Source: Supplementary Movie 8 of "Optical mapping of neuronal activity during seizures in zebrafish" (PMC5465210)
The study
The authors use wide-field fluorescence imaging of a calcium sensor to record brain activity in living zebrafish larvae exposed to the convulsant drug pentylenetetrazole (PTZ), together with tail or swimming movements.

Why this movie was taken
It is one of three movies comparing how steady the head is under different mounting conditions (fully embedded in agarose; head embedded with tail free; head embedded with tail free plus d-tubocurarine). This is the third: a 4-day-old Tg(elavl3:GCaMP6s) larva treated with 2 mM d-tubocurarine (curarine), used as a paralysing agent. The convulsant is presumably PTZ; its dose is not given for this movie. All neurons express GCaMP6s (shown in grey, brighter when calcium rises). Single panel, larva mounted dorsal side up; from front to back the paper distinguishes telencephalon, optic tectum, cerebellum and medulla. Wide-field imaging gives no optical sectioning, so depths overlap. Playback is 10x real time; no clock or scale bar is shown.

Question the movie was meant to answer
How much, if at all, does the head shift or vibrate during the recording in this preparation, while brain fluorescence is being imaged?

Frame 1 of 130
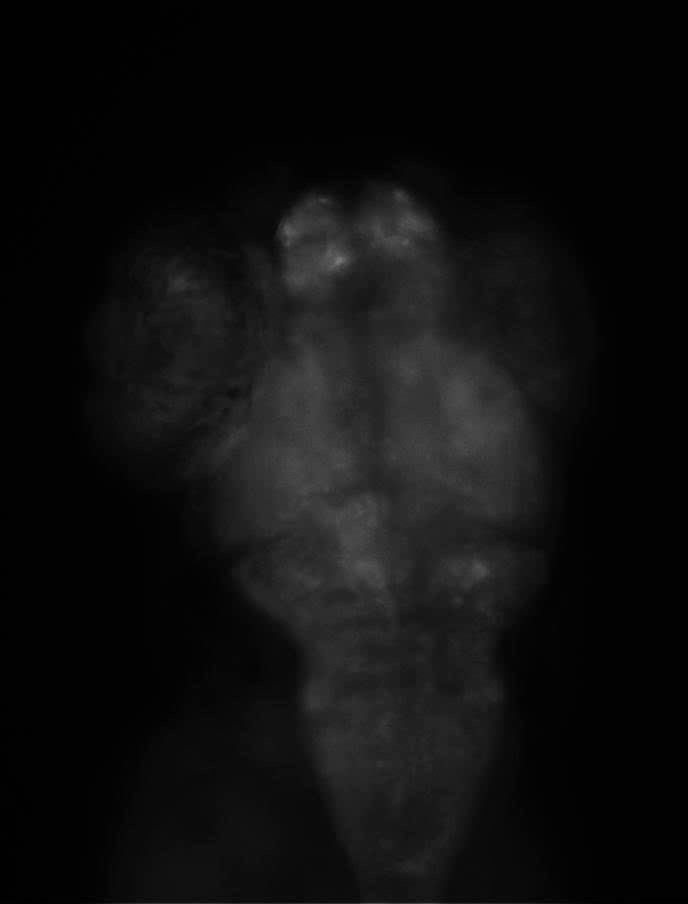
The brain of this 4-day-old larva lies open to view from above: the paired telencephalic lobes at the front, the broad optic tecta between the eyes, the cerebellum behind them, and the medulla tapering toward the spinal cord. Every neuron carries GCaMP6s. When neurons fire, calcium enters through voltage-gated channels and the sensor brightens, reporting pooled spiking with a lag of up to seconds. Inhibition through GABA-A receptors normally keeps excitation local; PTZ blocks these receptors, so activity can recruit whole regions into seizures. Those discharges would usually drive the trunk muscles through acetylcholine release. Curarine blocks the muscle's nicotinic receptors, which should uncouple brain from movement, and the recording tests whether the head then stays still. Curarine can also act on central receptors in other preparations, so it may not be neutral for the brain.

At this moment the brain is probably between large discharges: the tecta and medulla give only a low, diffuse signal, with no brain-wide calcium rise. The telencephalon is brightest, with small hot spots, and the cerebellum has uneven patches near the midline and on one side. These could be locally active neurons or simply dense, superficial sensor expression; one frame cannot separate them, nor show whether the head moves.

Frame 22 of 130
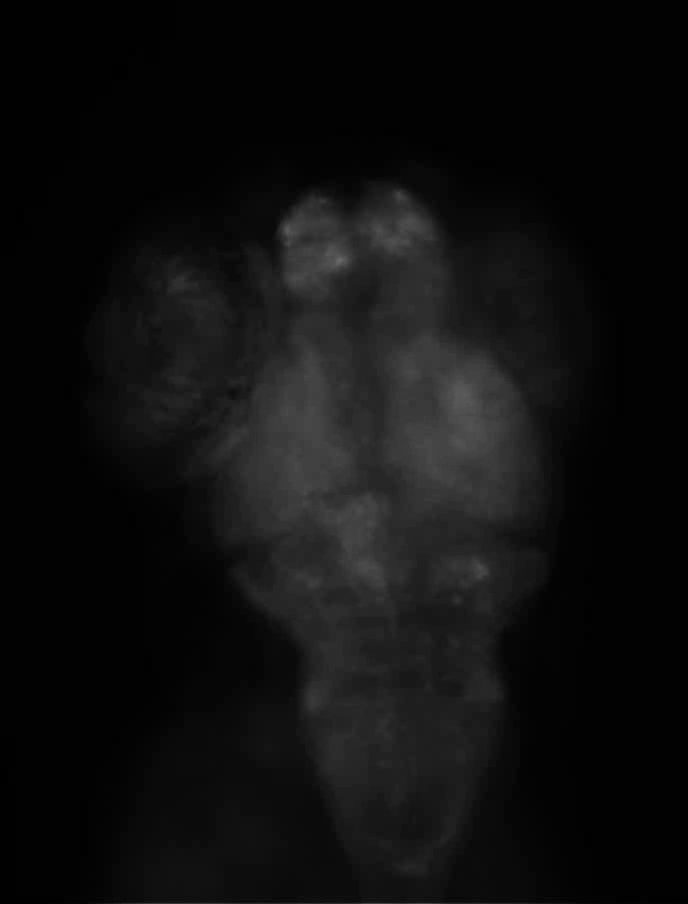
Calcium activity stays local and weak, and it involves both tecta. In the tectum on the side of the bright cerebellar patch, neurons in the lateral middle part brighten first, by about 18% within five frames, then fade while a focus further forward gains about as much and persists in this frame. The other tectum develops a softer focus of about 15% in a roughly matching lateral place from frame 5; by this frame that focus has begun to fade. The medulla and midline cerebellum dim by about 7%, so no brain-wide seizure has begun. Groups of tectal neurons are probably firing in turn: in other larvae, compact tectal assemblies activate even without visual input (PMC6021757). Weakened inhibition could enlarge such bursts, but these cannot be attributed to PTZ. The blur fits pooled signal from cell bodies and neuropil at several depths.

The telencephalic and cerebellar spots hold their positions, so head movement is an unlikely cause. The head shows no visible shift, as expected if curarine blocks the muscles, though without a large discharge this is not yet a demanding test of paralysis.

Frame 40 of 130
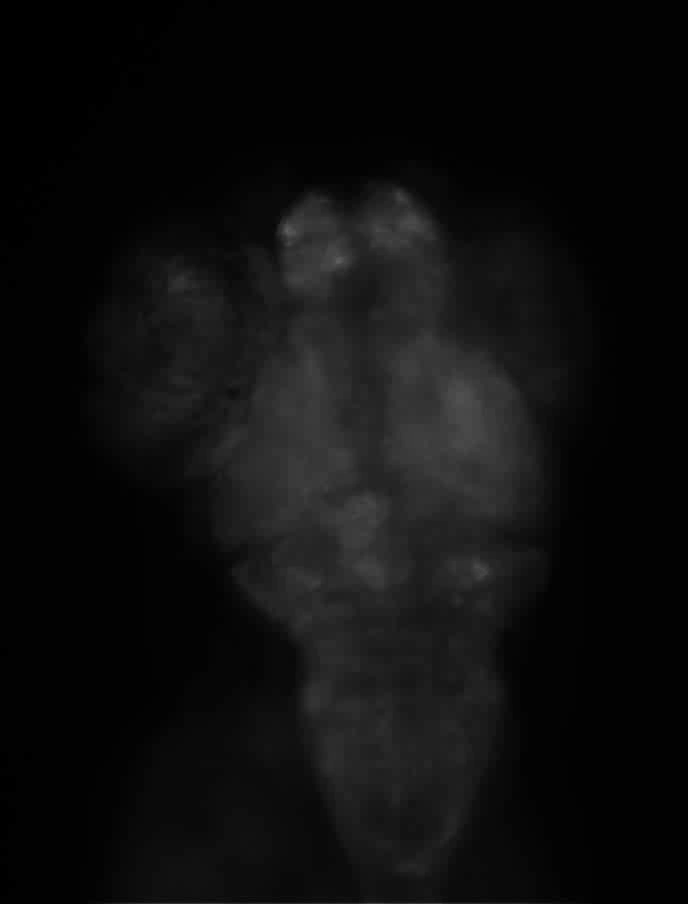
The tecta are quietening while the medulla begins to stir. Both tectal foci fade, by about 12% in the front lateral one that outlasts the other and 17% on the opposite side, so neither burst has spread. In the last three frames the caudal and lateral medulla slowly brightens by about 5%, weakly but on both sides, while the rest of the brain stays flat or falls. Medullary neurons are therefore probably raising their firing first, which fits weakened inhibition in a region rich in premotor cells, though the rise is small and its depth is unknown.

The telencephalon and midline cerebellum dim by about 11%, yet the eyes and yolk lose only a few percent or less. A fall in illumination alone would not be so uneven, so sensor bleaching, a decline in resting activity, or both are more likely; pooled fluorescence cannot separate them.

The telencephalic and cerebellar landmarks stay in register, so the head remains steady. Curarine and agarose may both contribute, but no large discharge has yet challenged the paralysis.

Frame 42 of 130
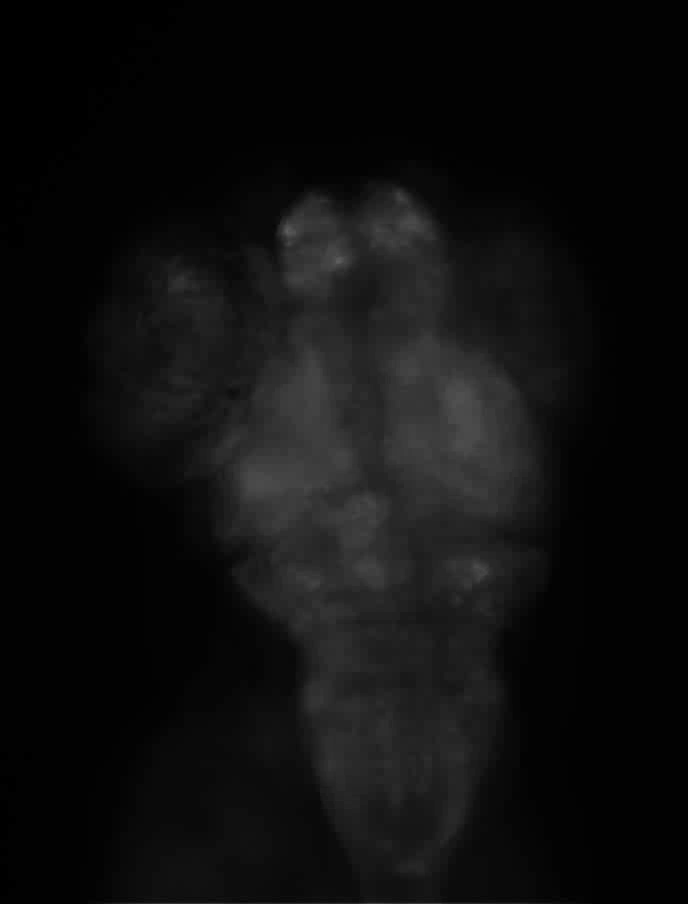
Neurons in the posterior lateral part of one tectum now fire together: calcium there jumps by about 40% in a single frame, after a rise of only about 7% in the frame before. The tectum ignites on top of the medullary rise already under way, since the caudal and lateral medulla has gained roughly a tenth more over the last two frames. Faint rises also appear forward and medially in the same tectum, beside the cerebellum on that side, in the front medulla and at the opposite tectum's posterior margin.

This tectum's earlier focus had faded and lay further forward, so new cells are probably responsible. Medullary neurons may have driven it, or both regions may share an input; local excitation, less restrained under PTZ, could then synchronize the tectal cells. An ordinary tectal burst cannot yet be excluded. The opposite tectum only keeps its anterior lateral hotspot, and the telencephalon does not respond, so this is not yet a brain-wide seizure.

The telencephalic and cerebellar landmarks stay in place, so the new signal is not a movement artefact, and this burst causes no visible head shift.

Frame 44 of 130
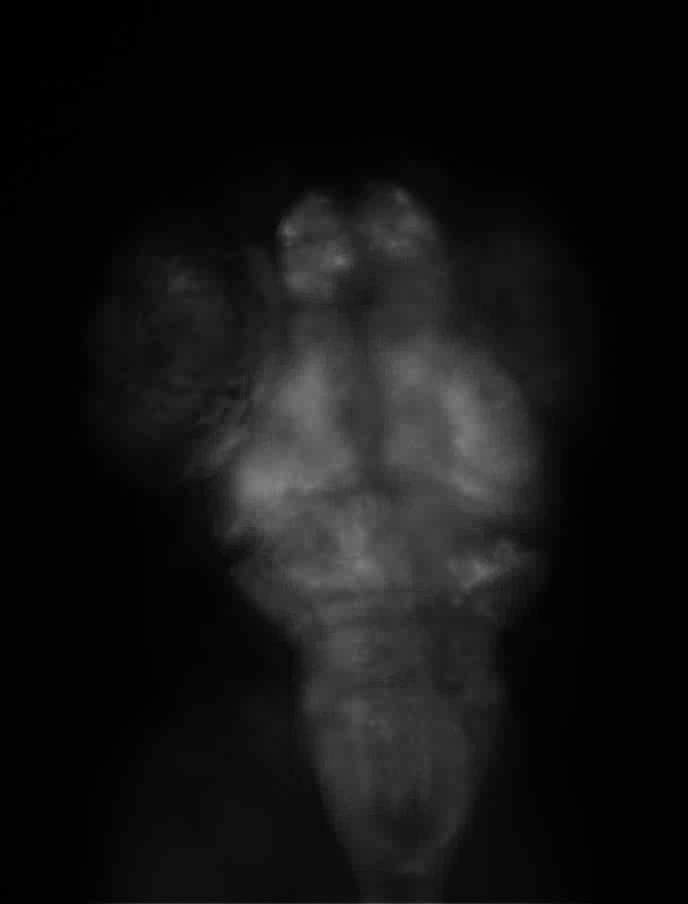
The tectal burst has become a spreading discharge. Within one frame of the tectal ignition, calcium climbs almost together in both tecta, the cerebellum and the medulla. The newly active tectum stays ahead posterolaterally, at about half of its eventual-looking steep rise, while the opposite tectum's hotspot re-brightens and extends back along its lateral and posterior margin. The cerebellum near the midline and on the first-ignited side, and the front of the medulla, strengthen at the same pace. The posterior telencephalon also starts to brighten in this frame, by 15 to 20%, whereas its front and the eyes barely change, which argues against brighter illumination.

Commissural and tectum-to-hindbrain pathways could carry this recruitment, probably helped by PTZ-weakened inhibition, but the medulla was rising beforehand, so ascending drive or shared input is as plausible. GCaMP6s and the frame interval are too slow to resolve the spike order.

The telencephalic spots and hindbrain outline hold their positions, so the head stays steady under a stronger challenge. The lateral cerebellar patch lengthens outward, more likely through added active neurons than displacement, since its brightest part hardly moves.

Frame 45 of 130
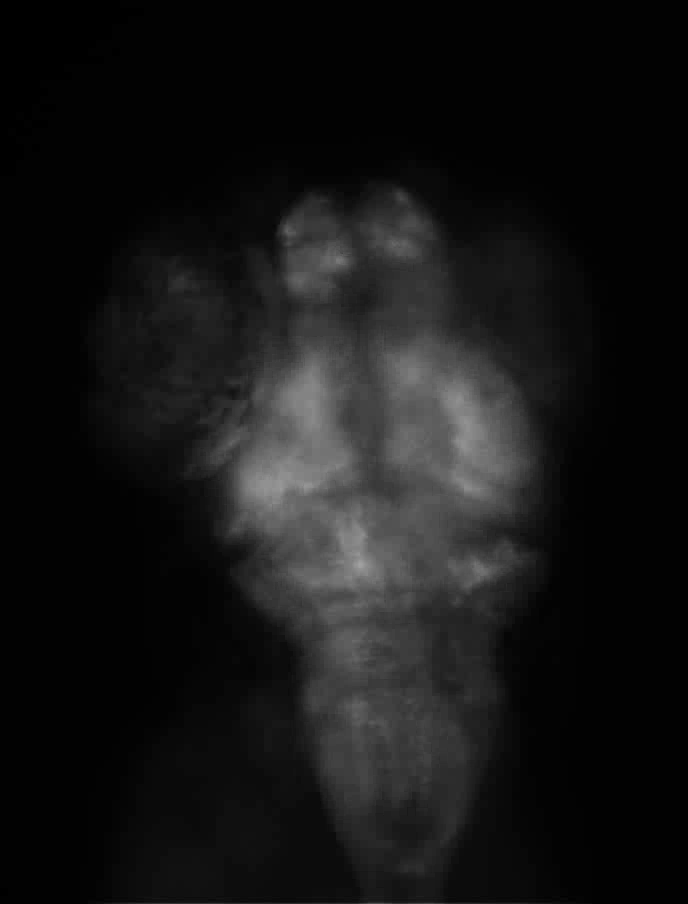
The discharge is still building everywhere it has reached, now including the forebrain. In the tectum that ignited at the back, calcium rises through the anterior and medial zones as well as posteriorly, so the posterolateral focus stands out less. The opposite tectum strengthens along its lateral band and posterior margin. Midline cerebellar neurons brighten most sharply, the lateral cerebellar patch gains as well, and lengthwise streaks stand out in the medulla. The posterior part of both telencephalic lobes is about a third above its level before the discharge, although the front has hardly moved.

Each recruited group probably excites others while PTZ weakens the inhibition that would stop them. The telencephalon trails the midbrain, as it does at the onset of generalized PTZ seizures in other larvae (PMC6707163). Part of the rise may be GCaMP6s still accumulating signal from spikes already fired. The medullary streaks could be reticulospinal or other premotor columns, but wide-field blur prevents identification.

The telencephalic spots and medullary outline stay in register. If motor commands are being sent, they produce no visible head movement, consistent with curarine's block, although agarose also restrains the head.

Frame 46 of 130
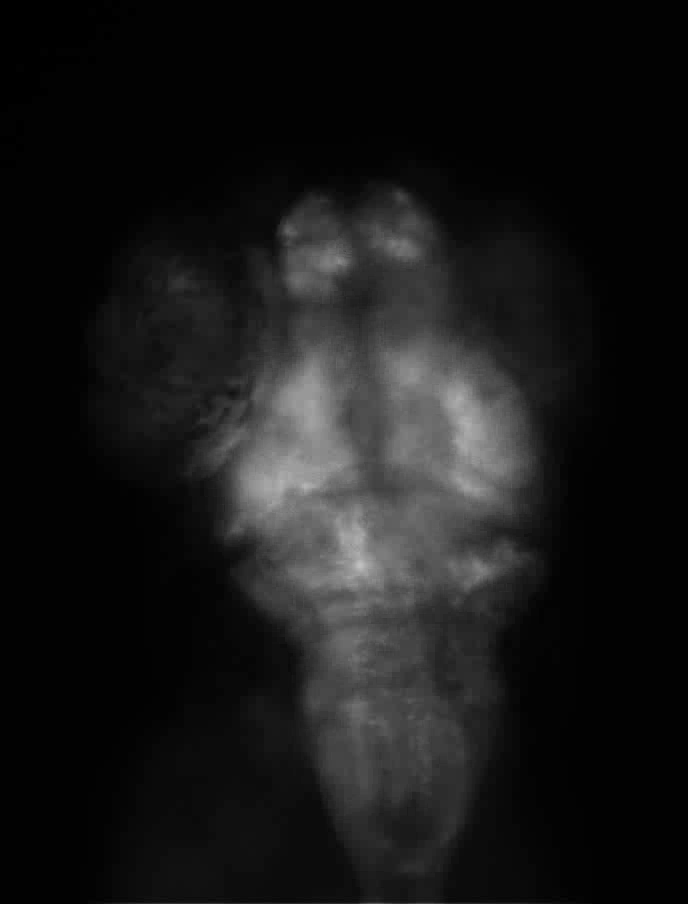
The forebrain's part in the discharge is now plain. Neurons in the posterior medial part of both telencephalic lobes reach more than one and a half times their level before the discharge and keep brightening together, while the front of the lobes changes much less. The eyes gain only about a tenth, probably light scattered from the brain, so extra illumination cannot explain the focal rise. The event involves all the major divisions, with the telencephalon a frame or two behind the tecta.

Both tecta keep rising within territories already recruited, as do the midline cerebellum and the medullary streaks. This probably reflects continued firing plus GCaMP6s still accumulating calcium signal, rather than a new wavefront. The near-simultaneous rise in the two lobes suggests shared ascending input or commissural coupling, with PTZ presumably lowering the threshold, but the sensor cannot show which.

The cerebellar spot, tectal margins and medullary outline stay in register, so even this broader discharge produces no visible head shift.

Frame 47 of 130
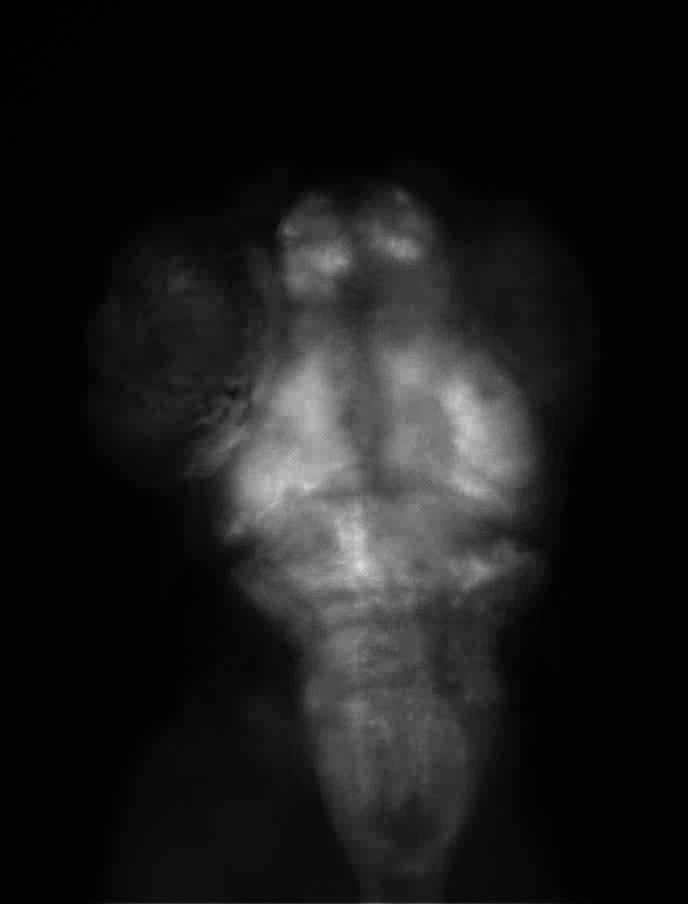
The discharge is deepening within territory it already holds. Calcium climbs further in every recruited region: both tecta, the strip of neurons near the cerebellar midline, the lateral cerebellar patch, the medulla and the posterior telencephalon. No new region joins. The midline strip gains most, by about an eighth in this one frame, while the telencephalic foci gain nearly as large a share and the lateral patch rather less. The forebrain has therefore not levelled off, and the lateral patch is taking part rather than merely being densely labelled. The posterolateral tectal focus is the first place where the steps are getting smaller.

Continued synchronous firing under weakened inhibition would produce this, but so would GCaMP6s catching up with spikes already fired; the sensor's slow rise means the firing itself could have peaked earlier.

The telencephalic spots, tectal–cerebellar border and medullary outline remain in register, so the growing discharge still moves the head by no visible amount.

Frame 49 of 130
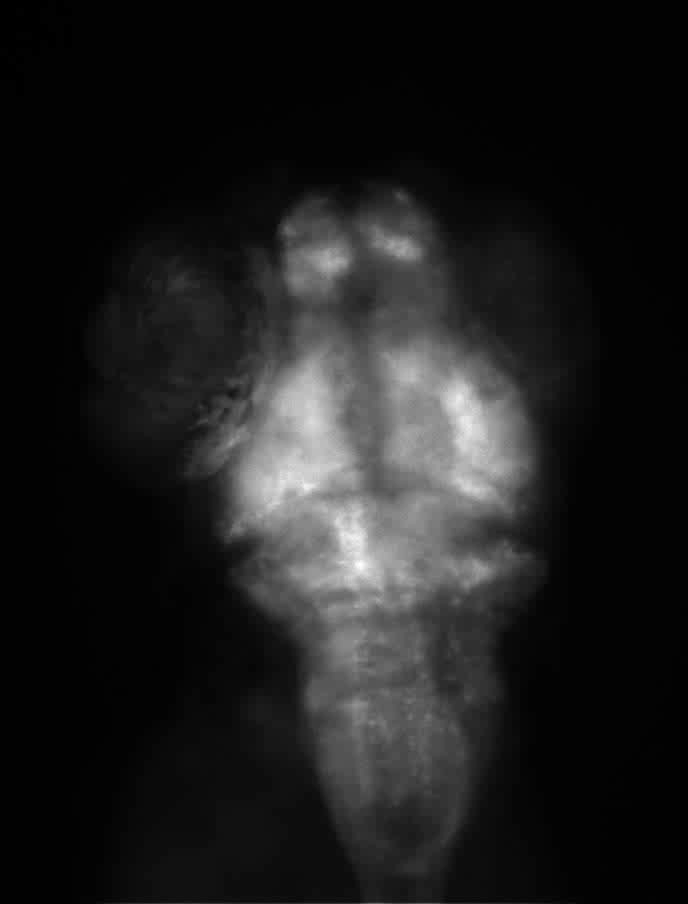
The discharge is still climbing throughout the brain. Calcium rises further along the lateral band of the tectum with the older hotspot, through the medial zones of the other, and most of all in the cerebellar midline strip. The telencephalic foci, lateral cerebellar patch and anterior medulla each gain about 15% over these two frames, so the growth is general rather than confined to midbrain and midline cerebellum. Recurrent excitation, probably released by PTZ, could sustain firing there, although GCaMP6s may still be catching up with earlier spikes.

Medullary neurons stand out as small points in lengthwise rows. The rows have been emerging since the discharge reached the hindbrain and the whole region is brightening, so hindbrain columns probably are taking part. Their extra sharpness in this frame coincides with a video-compression refresh that also sharpens texture beside the eye, so it adds no evidence of new firing.

The cerebellar hotspot and tectal margins stay in register, so the head shows no visible sideways or lengthwise shift; a small movement in depth cannot be excluded.

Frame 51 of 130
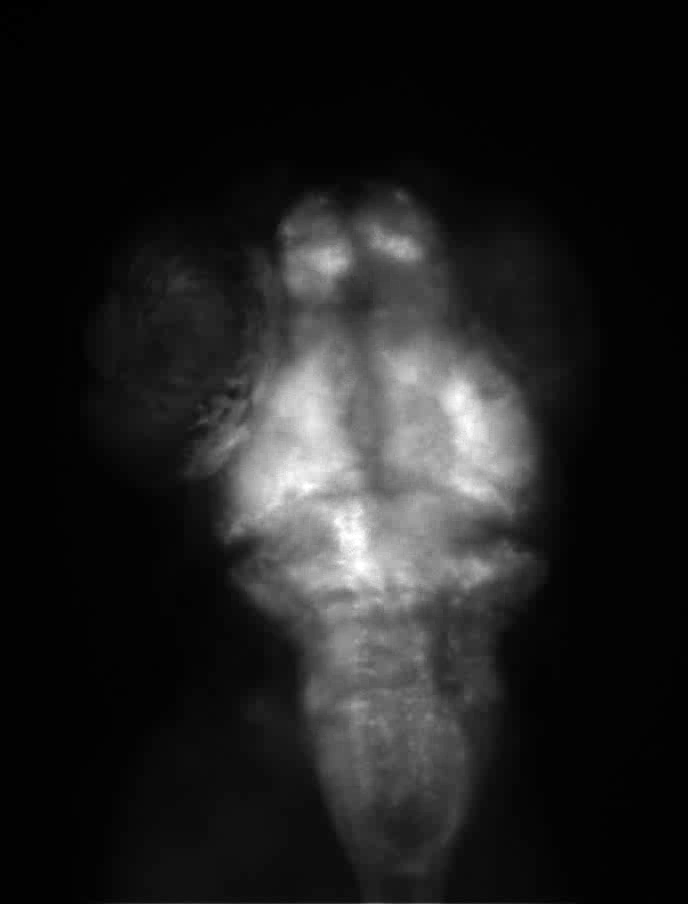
The discharge is still building, but in smaller steps and without new territory, so parts of it are nearing a plateau. The lateral tecta have almost stopped rising. Calcium keeps growing in the midline cerebellar strip and the band of cells along the back of the cerebellum, in the posterior and medial parts of the tectum that ignited at the back, and, by about a tenth each, in the telencephalic foci and the anterior medulla. The lateral cerebellar patch gains slightly less.

A slowing rise could mean that firing is easing while GCaMP6s still accumulates signal, or that ongoing firing is coming into balance with calcium clearance. Sensor saturation is less likely to explain all of it, because dimmer regions are slowing too.

The medullary rows brighten with their surroundings, which supports their taking part in the discharge. The telencephalic spots, cerebellar strip and medullary outline stay in register, so the head remains steady close to the strongest activity so far.

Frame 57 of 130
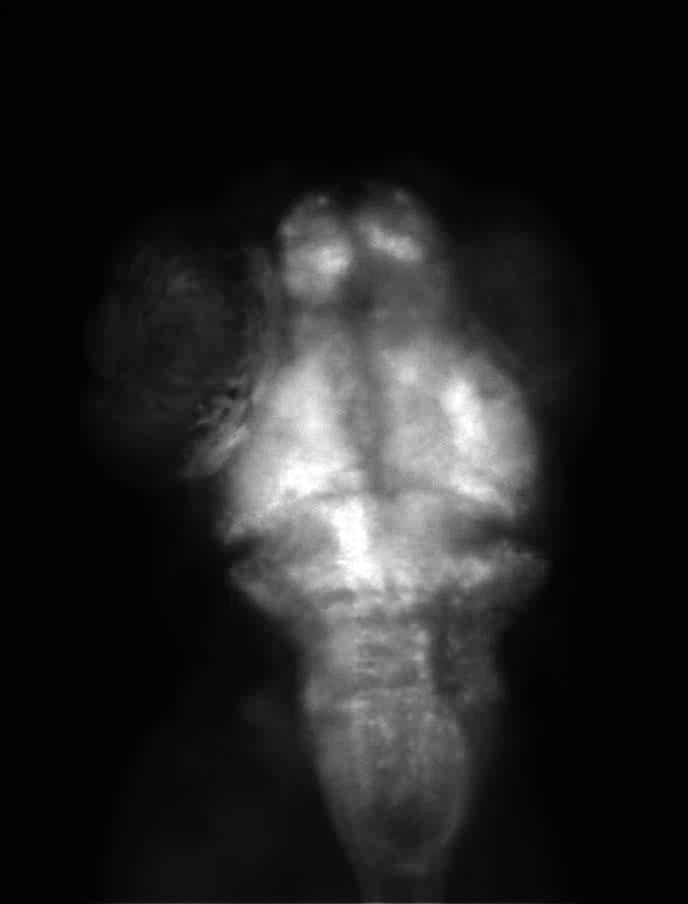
The discharge peaks at different times in different places. The lateral parts of both tecta reach their maximum at frames 53 to 54 and have begun to slip, and the telencephalic foci rise until about frame 55 and then hold. The medial brain keeps gaining: the strip beside the cerebellar midline fills out along its length, and the cells across the midline, the posterior medial margin of the tectum that ignited at the back, and the medulla all still rise, the anterior medulla by more than a tenth over the interval.

The lateral tectal cells that led the brain-wide surge are thus the first to weaken, while medial hindbrain and cerebellar neurons probably still receive strong excitatory drive, with PTZ weakening local inhibition. Sensor lag alone is a less convincing explanation now that the regions have diverged, though calcium clearance may also differ between them. About half of the strip is at the display maximum, so clipping hides part of its rise.

Telencephalic spots, cerebellar edges and medullary outline stay in register, so this sustained discharge still causes no visible head shift.

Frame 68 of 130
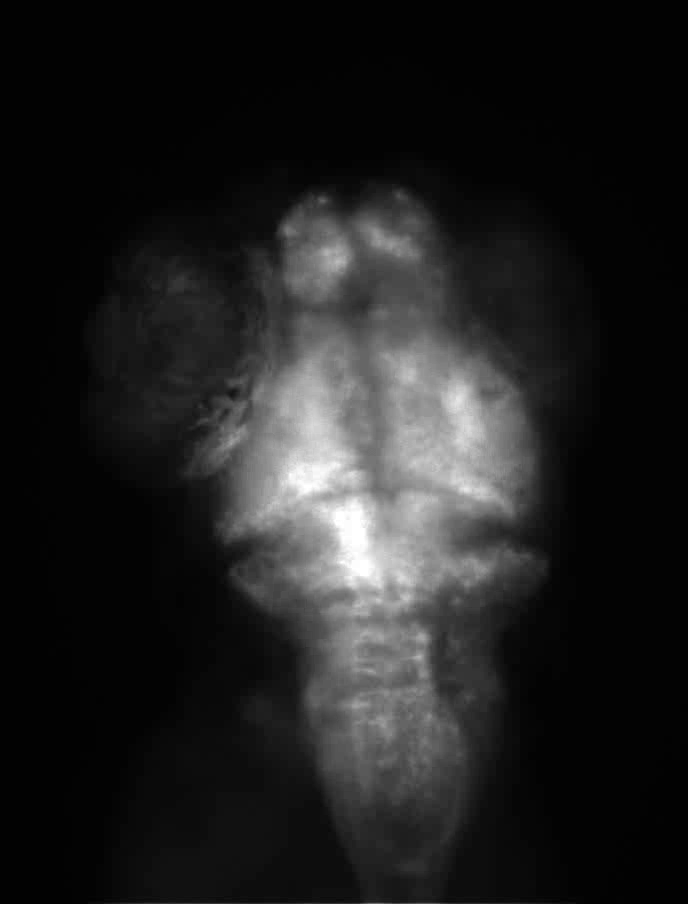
The discharge has passed its peak and is subsiding from the sides of the brain toward the midline. Whole-brain calcium stays on a plateau until about frame 60. Since frame 57 the lateral tecta have lost about a fifth, the telencephalic foci about 15% and the lateral medulla about a tenth. Medial cells last longer: the posterior medial zone of the tectum that ignited at the back, the cells across the cerebellar midline and the inner medulla rise until frames 61 to 62 and have since fallen by only a few percent. The midline cerebellar strip stays intense, but its clipped area has begun to shrink since about frame 62, so it has probably turned too.

Firing has probably eased as potassium currents, synaptic depression or remaining inhibition curb excitation, while pumps and buffers clear calcium. The smooth decline suits GCaMP6s's slow decay, so spiking may have dropped earlier. Bleaching may contribute, but the regional differences argue against it as the sole cause.

The telencephalic spots, tectal margins and medullary outline stay in register, so the head also remains steady as the discharge winds down.

